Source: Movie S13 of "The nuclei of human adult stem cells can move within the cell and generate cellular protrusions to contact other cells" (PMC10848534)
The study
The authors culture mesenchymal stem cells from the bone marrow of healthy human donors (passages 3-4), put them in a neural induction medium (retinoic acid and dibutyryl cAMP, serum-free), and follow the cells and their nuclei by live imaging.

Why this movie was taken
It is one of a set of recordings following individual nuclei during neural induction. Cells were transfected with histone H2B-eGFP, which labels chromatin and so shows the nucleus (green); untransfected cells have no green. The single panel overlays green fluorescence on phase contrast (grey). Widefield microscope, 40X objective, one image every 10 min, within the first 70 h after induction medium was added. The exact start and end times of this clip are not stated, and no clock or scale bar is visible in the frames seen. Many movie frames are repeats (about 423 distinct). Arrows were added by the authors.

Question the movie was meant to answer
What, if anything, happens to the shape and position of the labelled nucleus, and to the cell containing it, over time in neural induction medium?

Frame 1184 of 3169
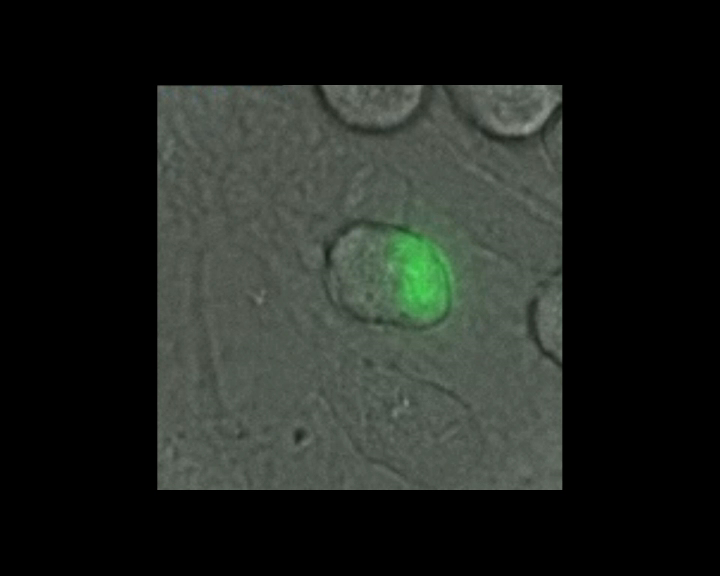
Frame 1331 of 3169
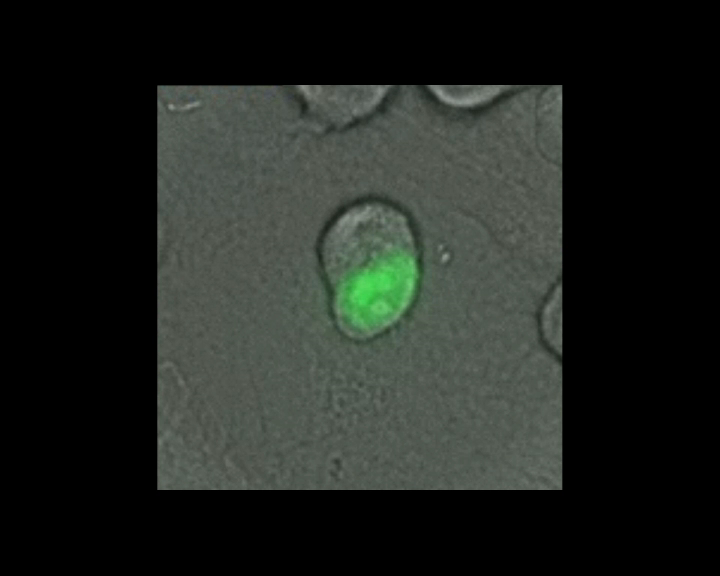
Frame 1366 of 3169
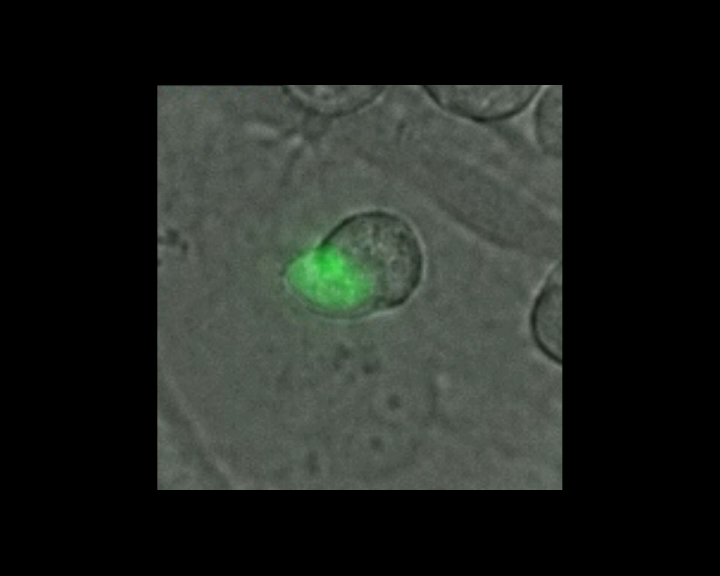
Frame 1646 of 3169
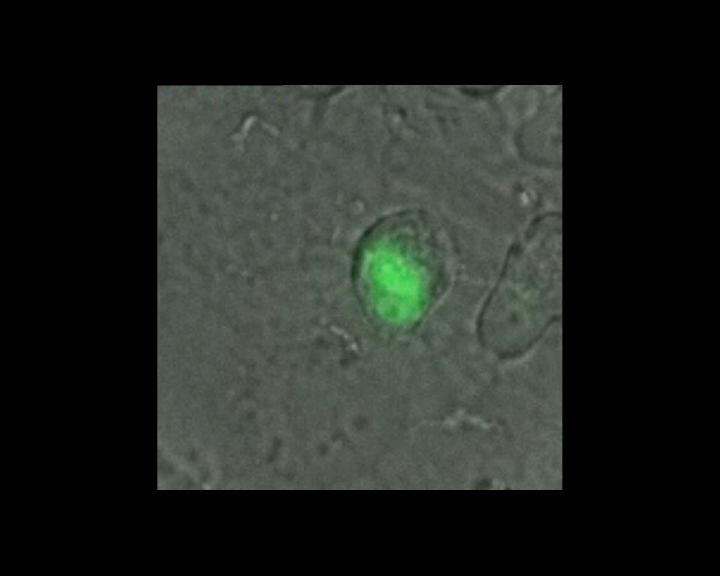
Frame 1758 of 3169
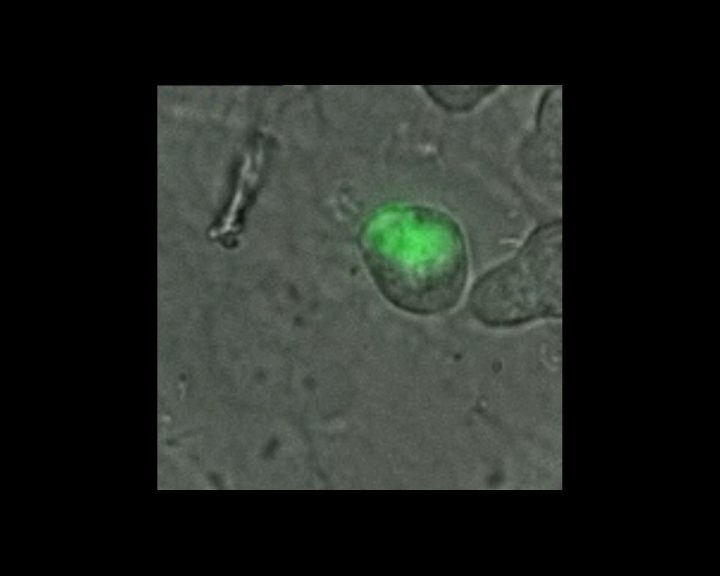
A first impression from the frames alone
Nuclear orientation is held, released, then held again, and the second hold coincides with visible basal tethers. Seen: from 470 to 1266 the nucleus stays on one side of the rounded cell. Between about 1266 and 1809 the axis passes through very different directions. From about 1975 to 3165 the larger lobe stays within one broad sector, roughly opposite the basal lines first clear near 2080. If repeats are even, these phases last about 18 h, 12 h and 26 h. Inference: loss of adhesion may let the whole cell roll, and renewed or retained anchorage may stop it. Alternatively, an internal polarity axis (centrosome, microtubules) becomes fixed with the nucleus opposite the tethered pole. The notes treat rolling versus internal motion as undecidable throughout, but mobility that depends on anchorage would separate the two. Tether visibility varies with focus, so the coincidence is provisional.

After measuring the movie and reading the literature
Nucleus settles, swings, settles; tethers don't explain it
In one rounded human bone-marrow stem cell the nucleus stayed on one side for about 18 h, swung through most of a circle over 12 h and then settled for 26 h, but one measured tethered cell in the same study turned its nucleus just as fast, so being tethered is not enough to hold a nucleus still.

What could not be tested comes first. Adhesion was not imaged, my automatic tether score failed, stage drift could not be measured, and the sequence comes from one cell. What holds the nucleus is therefore open.

A flat bone-marrow stem cell rounds up in neural induction medium and its nucleus ends on one side of a ball-shaped body. The first reader saw the nucleus held, released and held again, and suggested tethers as the brake.

The sequence is real. The clip has 423 evenly spaced images. The direction from cell centre to nucleus changed by about 10 degrees per hour for 17.7 h, then swept a net 300 degrees in 12 h at a median 50 degrees per hour, then changed by about 7 degrees per hour for 26 h. The swings are obvious by eye. The mobile phase is stop-and-go, reverses, and at times carries the nucleus over the face of the cell. Rest begins near frame 1800, before the clear lines at about 2080. I could not show the same three phases reliably in any of five other movies.

Tethers alone are not enough to hold a nucleus. Fine lines touch this cell during its mobile phase. In Movie S4, the one tethered cell I could measure, the nucleus turned about 474 degrees in 9.7 h at 51.5 degrees per hour with projections on both sides. Fig. S3 shows turning with projections in place for three nuclear shapes. Against this, in Movie S10 the nucleus sits opposite a clear tether for a long stretch, so a weaker role for anchorage survives.

The leading guess for the second rest is ordinary polarity, at about 30%. From 1809 to 2430 the body shifted 95 pixels with the nucleus leading and lines trailing, and the same group reported nucleus-first migration, largest lobe forward. But in every other stretch measured, direction of shift and nucleus disagree. Chance pauses, or the lobed shape acquired during the last swing, are nearly as likely.

One by-product: in Movie S4 a bright granule cluster seems to circle opposite the nucleus while the projections stay. My measure is largely forced by masking and has no null, so this rests on the eye. Turning of nucleus with cytoplasm is known in Caco-2 cells, where weaker coatings slowed it.

Fig. 6 already displays this cell's sequence. What is added is a speed record for one cell, with the proposed cause contradicted in its simple form.

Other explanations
Causes of the second hold:
1. Chance pauses of an intermittently moving nucleus: about 25%. For: one cell, two transitions, pauses inside the mobile phase. Against: 50 versus 7-10 deg/h over many hours.
2. Nuclear shape: becoming lobed or tailed lodges the nucleus. About 20%. For: solidity about 0.97 at frame 1200, 0.90 at 1975, then 0.90-0.93. Against: lobing starts at 1690-1720 during the fastest swing; the lobed nucleus of Movie S6 still moves.
3. Anchorage brake (first reader): simple form about 5%, weaker form (number, strength or layout of anchors) about 15%. For: clear lower lines in the second hold; Movie S10. Against: Movie S4 and Fig. S3A-C; lines in the mobile phase.
4. Internal centrosome or microtubule axis: cannot be tested, no label; may underlie polarity.
5. Artefact (repeats, focus, segmentation): under 3%. An illumination dip at about 1171-1183 precedes release by about 2 h; the similar jump at 2161-2167 has no release after it.
Whole-cell rolling versus internal turning is undecided in the main movie.

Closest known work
Nearest: PMC9712539 (opened by passages): same group and cell type; nucleus, and largest lobe, at the front of migrating intermediate cells. Same as the one nucleus-forward stretch here; held and released phases were not in the passages read. PMC10848534 (source, opened by passages): same cell and sequence of positions; no orientation measurement found. PMC12387757 (opened by passages): single Caco-2 cells, nucleus rotates together with cytoplasmic flow; rotation is slower on poly-lysine or uncoated glass, opposite to a simple release by loss of adhesion; different cell type. PMC9179490 (search abstract only): nucleus ahead of centrosome in Dictyostelium. Left as new: only the timing and speed record of one cell.

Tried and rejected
Automatic tether score: below background in every phase, no relation to speed (rho 0.03; within mobile phase -0.07); it missed tethers plain to the eye, so not counted either way. Background drift by template matching failed (r about 0.2). Outline segmentation in Movies S4, S5, S6, S7 and S10: poor overlays, numbers not used; S4 replaced by an orbit fit to nuclear centroids (residual 8 px on radius 32 px, late part only, frame 301 on). Front polarity as a general rule: rejected, it fits only one stretch. First run of the five-movie analysis returned nothing.

